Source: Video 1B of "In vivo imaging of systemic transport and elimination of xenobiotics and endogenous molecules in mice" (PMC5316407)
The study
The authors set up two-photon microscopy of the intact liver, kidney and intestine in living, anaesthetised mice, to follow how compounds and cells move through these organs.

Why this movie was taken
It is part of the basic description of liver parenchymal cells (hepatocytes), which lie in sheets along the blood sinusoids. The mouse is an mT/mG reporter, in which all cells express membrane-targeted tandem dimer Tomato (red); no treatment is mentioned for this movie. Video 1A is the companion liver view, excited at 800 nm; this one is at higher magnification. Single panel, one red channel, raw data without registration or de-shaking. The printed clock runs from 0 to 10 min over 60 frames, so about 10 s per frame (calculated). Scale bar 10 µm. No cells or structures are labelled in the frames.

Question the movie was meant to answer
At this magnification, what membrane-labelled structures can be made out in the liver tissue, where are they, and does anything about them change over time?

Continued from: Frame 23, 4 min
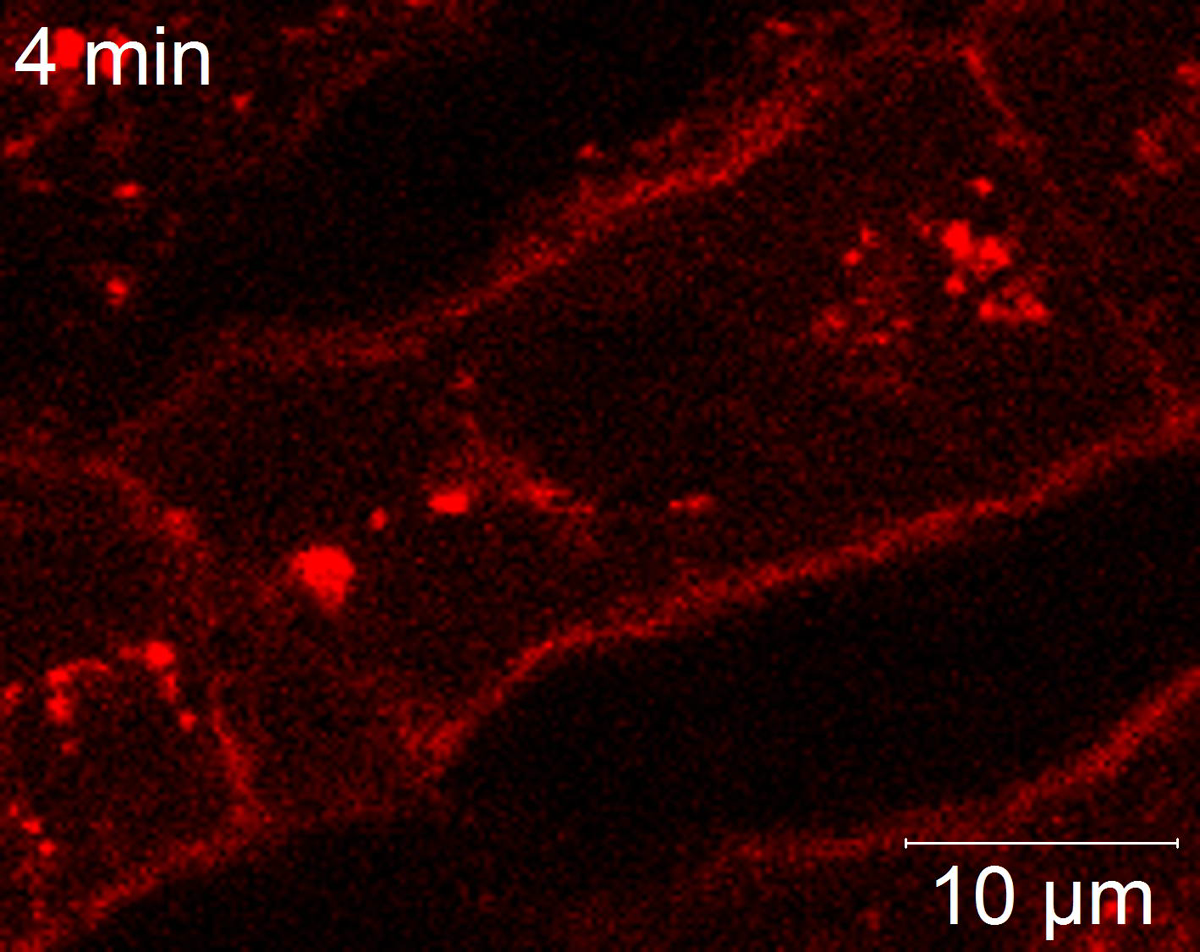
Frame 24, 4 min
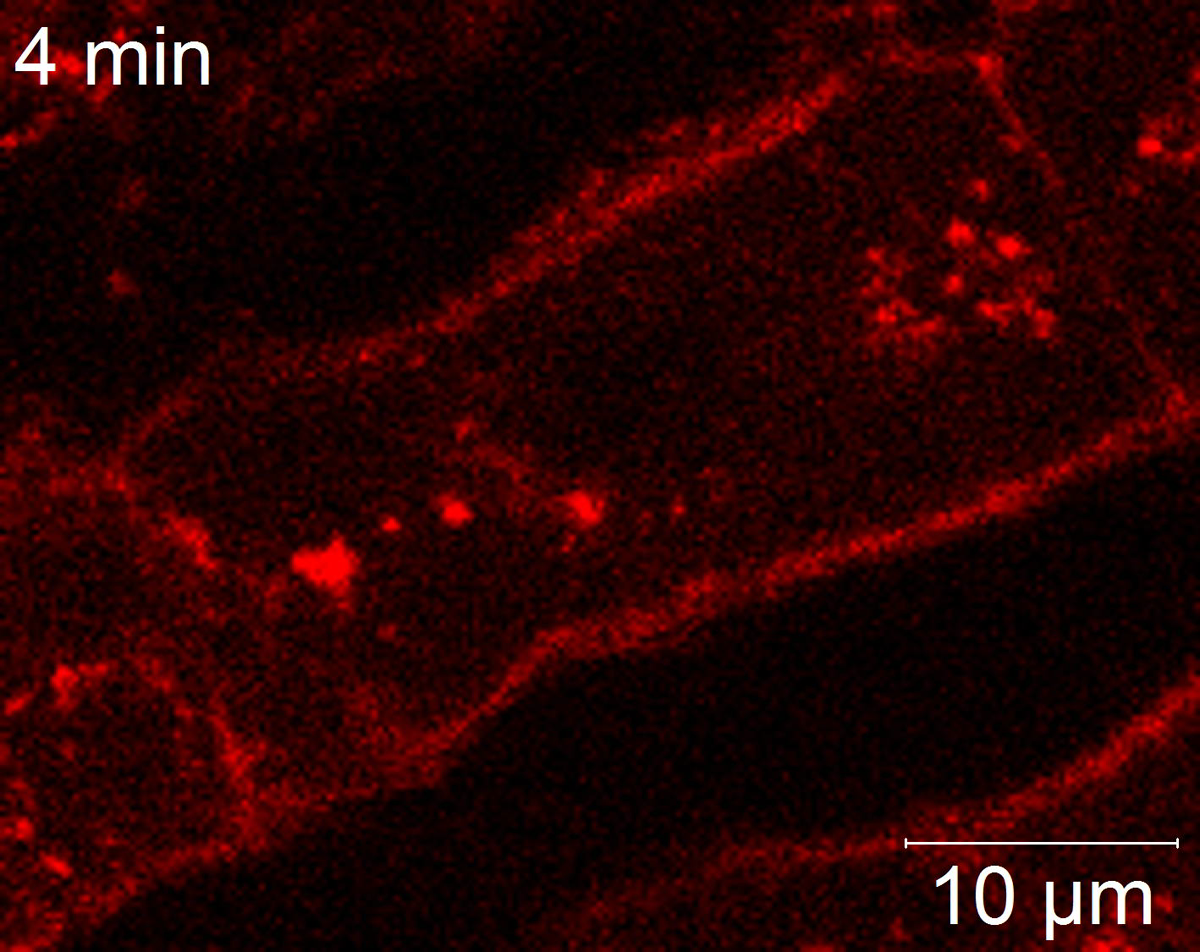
The hepatocytes concentrate membrane at one point of their probable shared border while the far-end hub keeps spreading. The thickened streak gains a compact, bright punctum about 1.5 µm across near its outer end, while the rest of the line dims but stays traceable. Material may have condensed there or vesicles docked, but a new organelle arriving would look the same. This punctum, the largest body and three smaller puncta form a row about 13 µm long along the plate. If the streak is a border, the row crosses from one cell into the next, so it cannot all lie on one microtubule track.

At the far end, the two brightest puncta move from about 1.4 to 2 µm apart, while the dim group beside them brightens and becomes more compact. That supports docked, unfused vesicles.

The neighbour's arch loses its brightest bead and fades to fragments. The thin end borders sharpen at the same time, so a focus shift may explain part of that loss. Both sinusoidal faces stay continuous.

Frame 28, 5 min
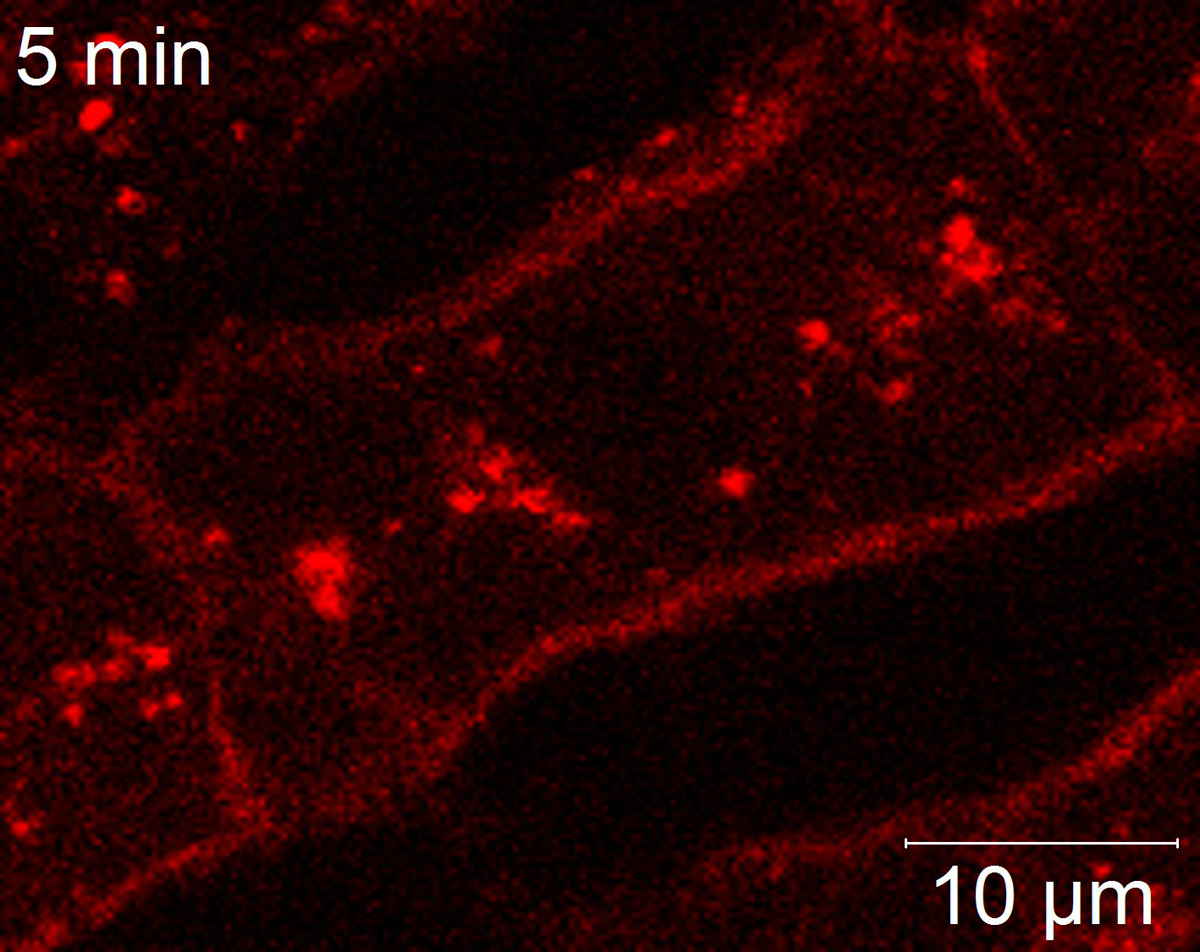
The far-end hepatocyte moves a membrane-bearing body around its nucleus while vesicle groups keep joining and parting. A punctum brightens within about 10 s where only a weaker spot lay, then moves about 1.5 µm toward the far end over 30 s, slowing as it goes. Steady one-way travel fits an endosome or lysosome in slow microtubule-guided transport better than random jostling. It briefly dims to a small ring and recovers, probably a limiting membrane passing partly out of focus. It stays 4-5 µm from the nucleus's centre, so it skirts the nucleus rather than crossing it.

At the far end, bright puncta chain together, separate, then regroup into a lumpy body: reversible docking rather than lasting fusion. At mid-plate, the compact punctum loosens while the border line stays continuous and brightens into a beaded chain, so vesicles probably gathered along it.

On the upper sinusoidal border's outer layer, a punctum stays nearly in place, possibly an endosome in the lining endothelium.

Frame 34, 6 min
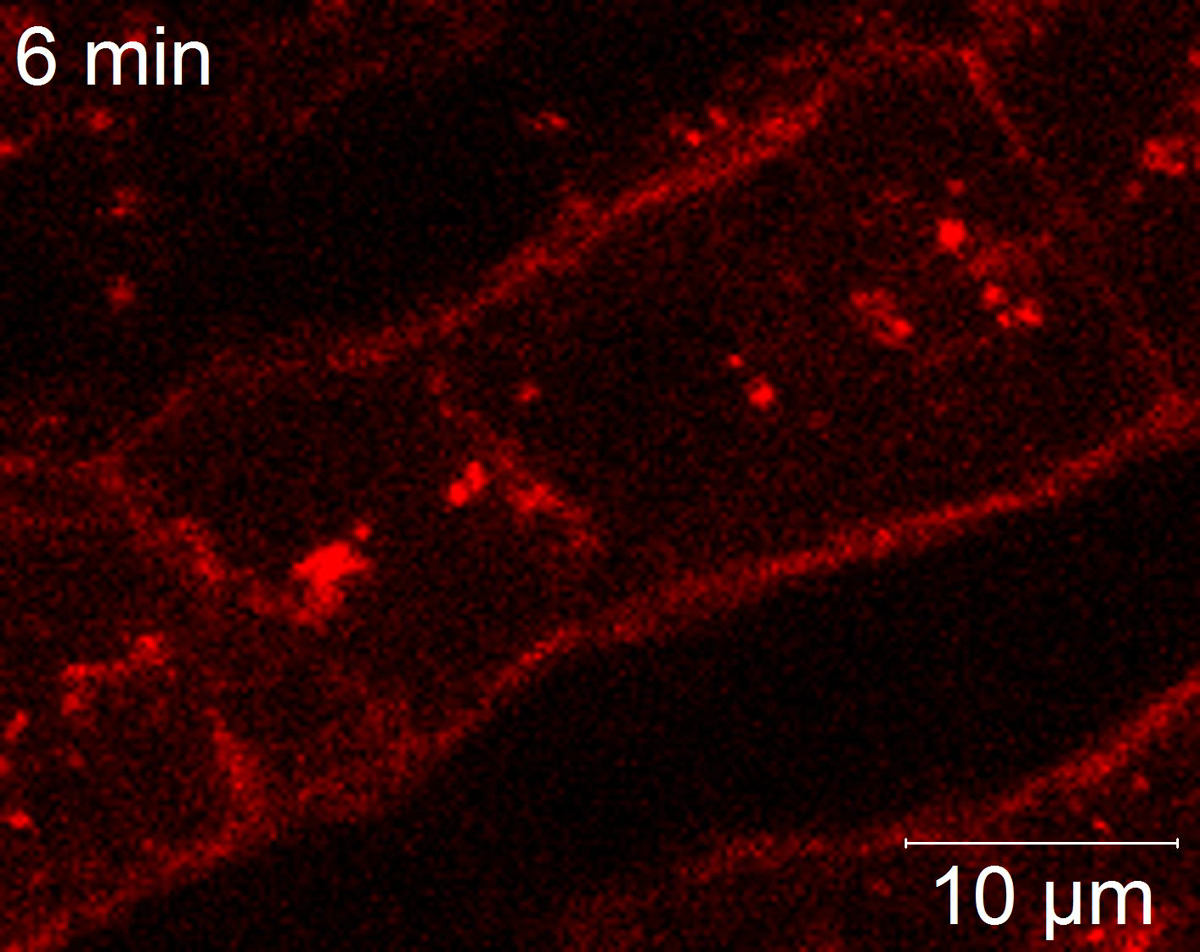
The far-end hepatocyte moves individual membrane bodies in stop-and-go steps, which fits intermittent motor-driven transport. The travelling punctum I described pauses for about 30 s, turns toward the upper sinusoidal face and covers roughly 2 µm within 10 s, ending over 3 µm from its resting place. It keeps about 4.5-5 µm from the nucleus's centre throughout, so it is rounding the nucleus, as an organelle on perinuclear microtubules would. Another punctum, apparently the same one throughout, leaves the far-end group for the lower sinusoidal face, covering about 3-4 µm in 20 s, then lingers and fades. Recycling to the surface is possible, but no fusion is seen and it could have left the optical plane.

The far-end hub separates into discrete puncta again, supporting reversible docking. The mid-plate line lasts the whole interval as an unbroken, beaded band, spanning about 8 µm at the end. Such persistence favours a border between two hepatocytes, with endosomes lying along it, over a passing carrier.

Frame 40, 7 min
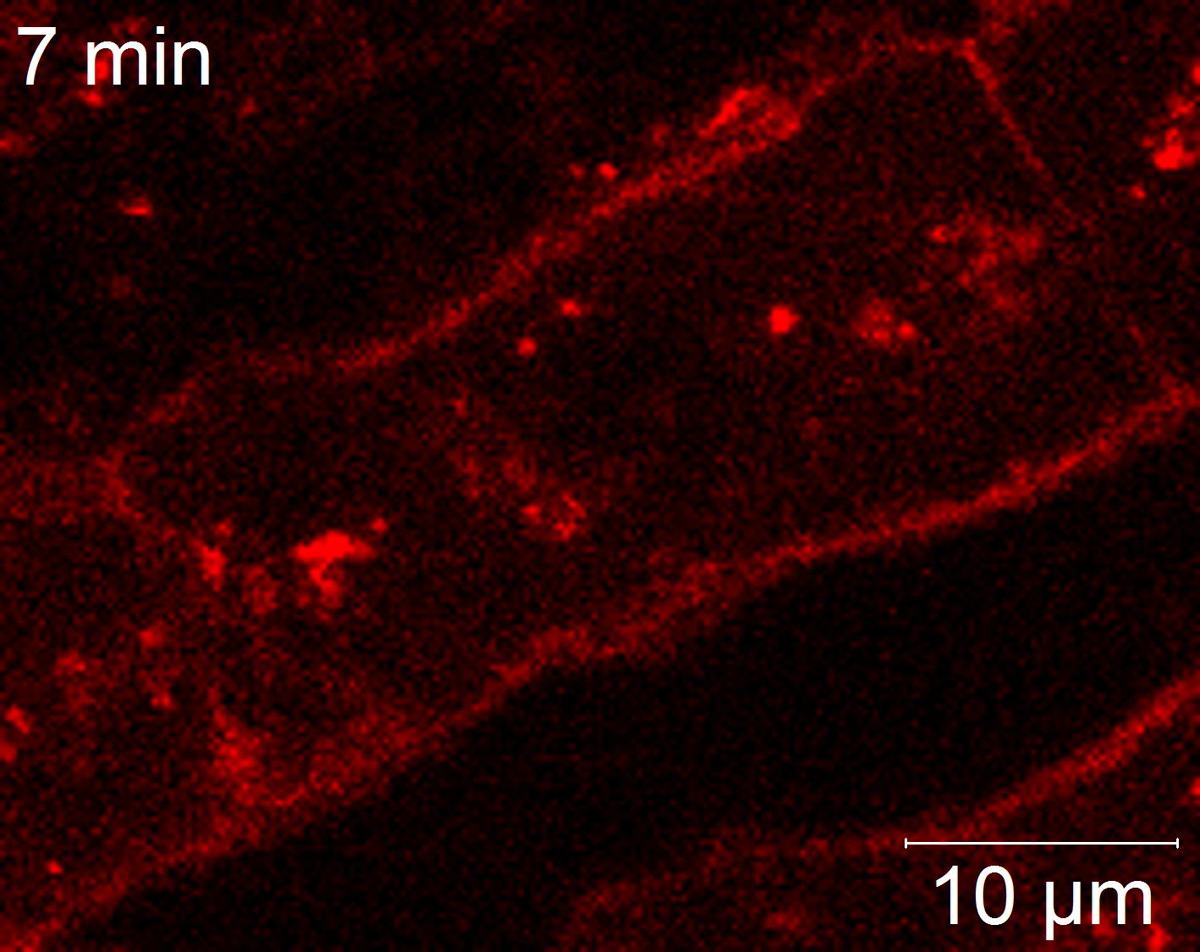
The hepatocytes dim the membrane along their probable shared border while individual bodies keep making short, uneven moves. The bright punctum beside the mid-plate band is lost and the band weakens by roughly a quarter, but it remains traceable along its course, with a ring-like cluster of about 2 µm at its lower end. Vesicles leaving a lasting border would do this. A focus shift may contribute, since a thin end border sharpens.

A small punctum between band and nucleus holds still for about 30 s, then covers roughly 1.5 µm toward the upper sinusoidal face, again fitting intermittent transport. The earlier traveller is lost. On the nucleus's other side a bright body emerges from a faint patch over 20 s, so it probably rose into focus or gathered vesicles. The far-end chain loosens into dim specks, while the largest body flattens but stays put.

On the upper border's outer layer, membrane opens within about 20 s into a loop roughly 3.5 µm long, possibly an endothelial fold or a contacting cell's process.

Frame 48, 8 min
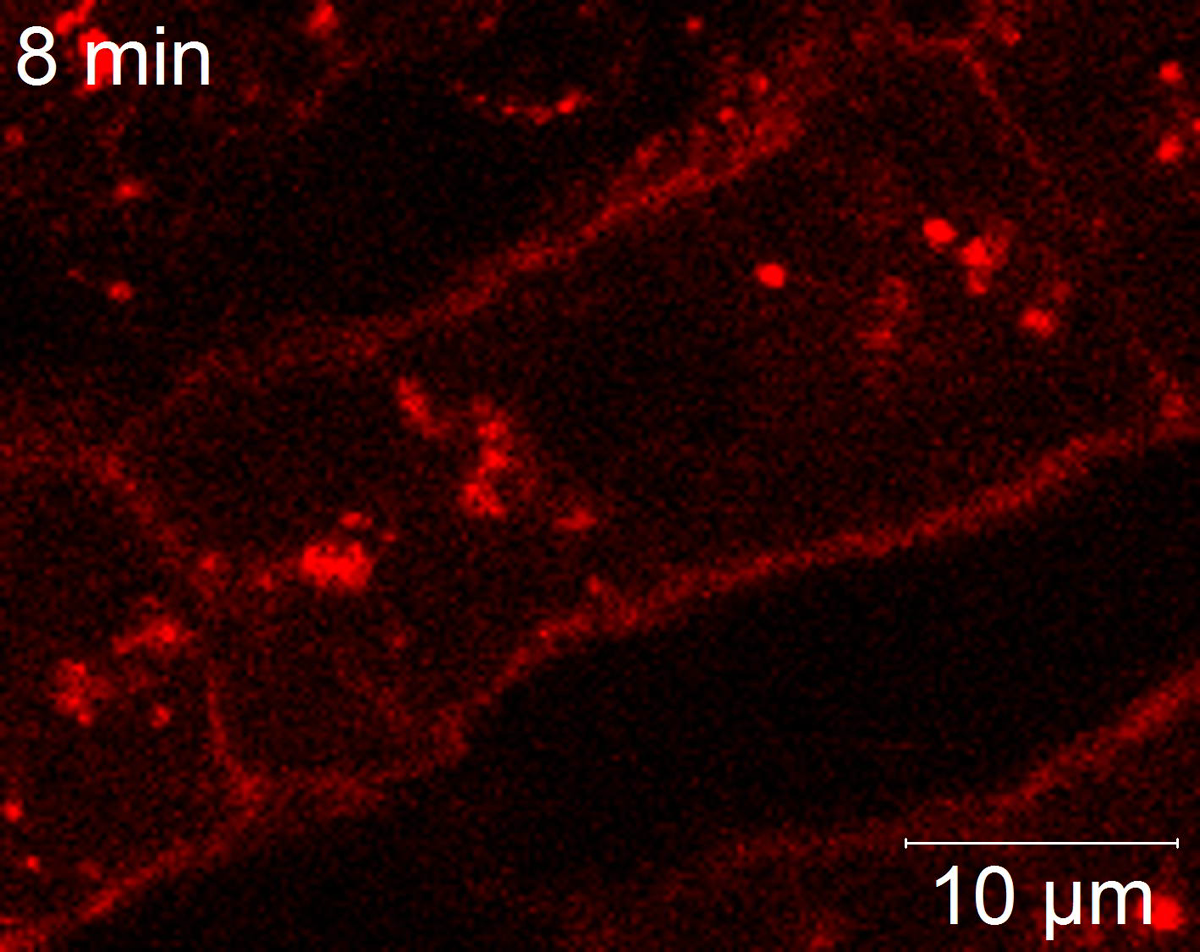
The hepatocytes keep membrane along the same mid-plate line, which fits a lasting border that endosomes visit. The oblique band persists throughout; within about 10 s at the end two bright, lumpy arms, roughly 2 and 4 µm long, light up on it, and its upper end now lies close to the upper sinusoidal face. Far-end puncta also brighten suddenly while the thin end border beyond them fades, so a focus shift probably adds to this and the arms need not be newly assembled.

The bright body between nucleus and far-end hub travels about 3 µm toward the upper sinusoidal face over roughly 40 s, then backs up about 1 µm, as motor reversals could produce. It vanishes and reappears, so disappearance alone does not show fusion.

The largest body stays anchored. On the upper border's outer layer, the loop collapses into beads. In the last frame only, a beaded string about 5 µm long shows inside the sinusoid, several micrometres from this border. It could be a process of a Kupffer or endothelial cell, or membrane on a passing blood cell.

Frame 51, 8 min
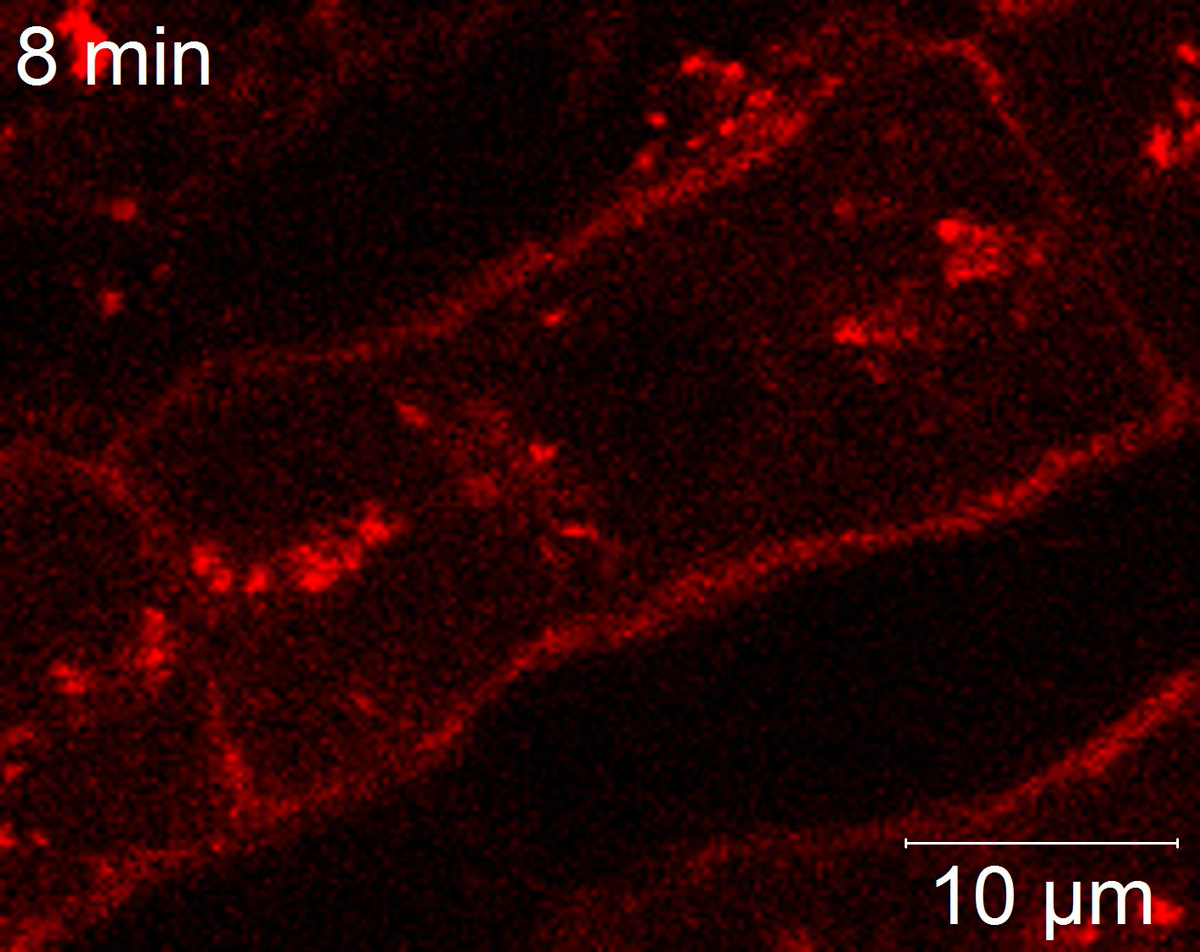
The hepatocytes draw the membrane cluster near the beaded border into a chain while the far-end cell hauls another body back past its nucleus. Within 10 s the largest body narrows and puncta line up on both sides, making a row of about 8 µm from the border toward mid-plate. The row lasts through the interval, so flicker is unlikely. The neighbour also holds puncta just across the border, and both groups lie within about 3 µm of the persistent dark gap. The authors describe vesicles clustering near the apical, canalicular membrane of hepatocytes, so the gap is probably a canalicular lumen and these its nearby vesicles.

The travelling body continues its reversal, covering roughly 3.5 µm in 30 s from near the upper sinusoidal face to a faint far-end patch. This strengthens the case for two-way motor transport; joining the patch does not show fusion.

The mid-plate arms disperse within 10 s into haze, then separate puncta, while the oblique band beneath them remains. A thin end border sharpens, so focus may contribute. Beyond the upper border, the beaded string is lost and beads regroup into an arc, possibly on an endothelial or Kupffer cell, or a blood cell touching the wall.

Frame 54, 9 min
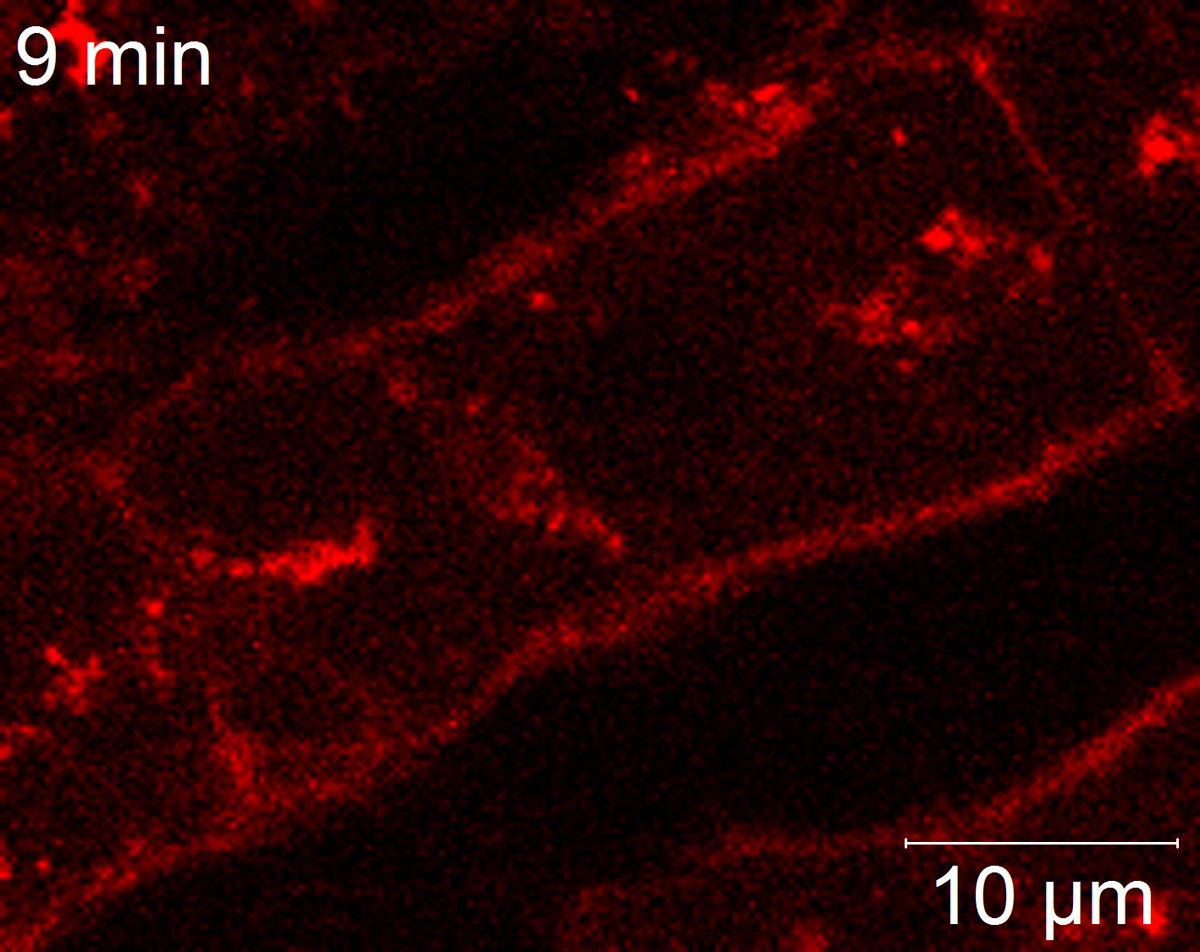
The hepatocyte beside the beaded border joins its chain of membrane bodies into one narrow structure, then lets the border end loosen. Separate puncta become a nearly continuous band about 7.5 µm long within 10 s; 20 s later only the inner 4-5 µm stays thick, ending in an upturned tip, with small beads toward the border. This fits a tubular endosome or Golgi-related ribbon switching between tubular and beaded forms, or vesicles packing along one track or along a canaliculus running in the plate. The "anchored largest body" I described is no longer a separate body, so it was probably one stretch of this deformable compartment. The neighbour's puncta at the border also dim, so focus may contribute.

At mid-plate, scattered puncta blur into haze along the oblique band before its beads return within 10 s, as vesicles shifting along a lasting border would. Both far-end groups reshuffle their puncta but hold their places, a few micrometres from the thin far-end border, as tethered hubs would.

Outside the upper sinusoidal face, the arc of beads gathers into a patch against the border, which fits retraction of an endothelial or Kupffer process.

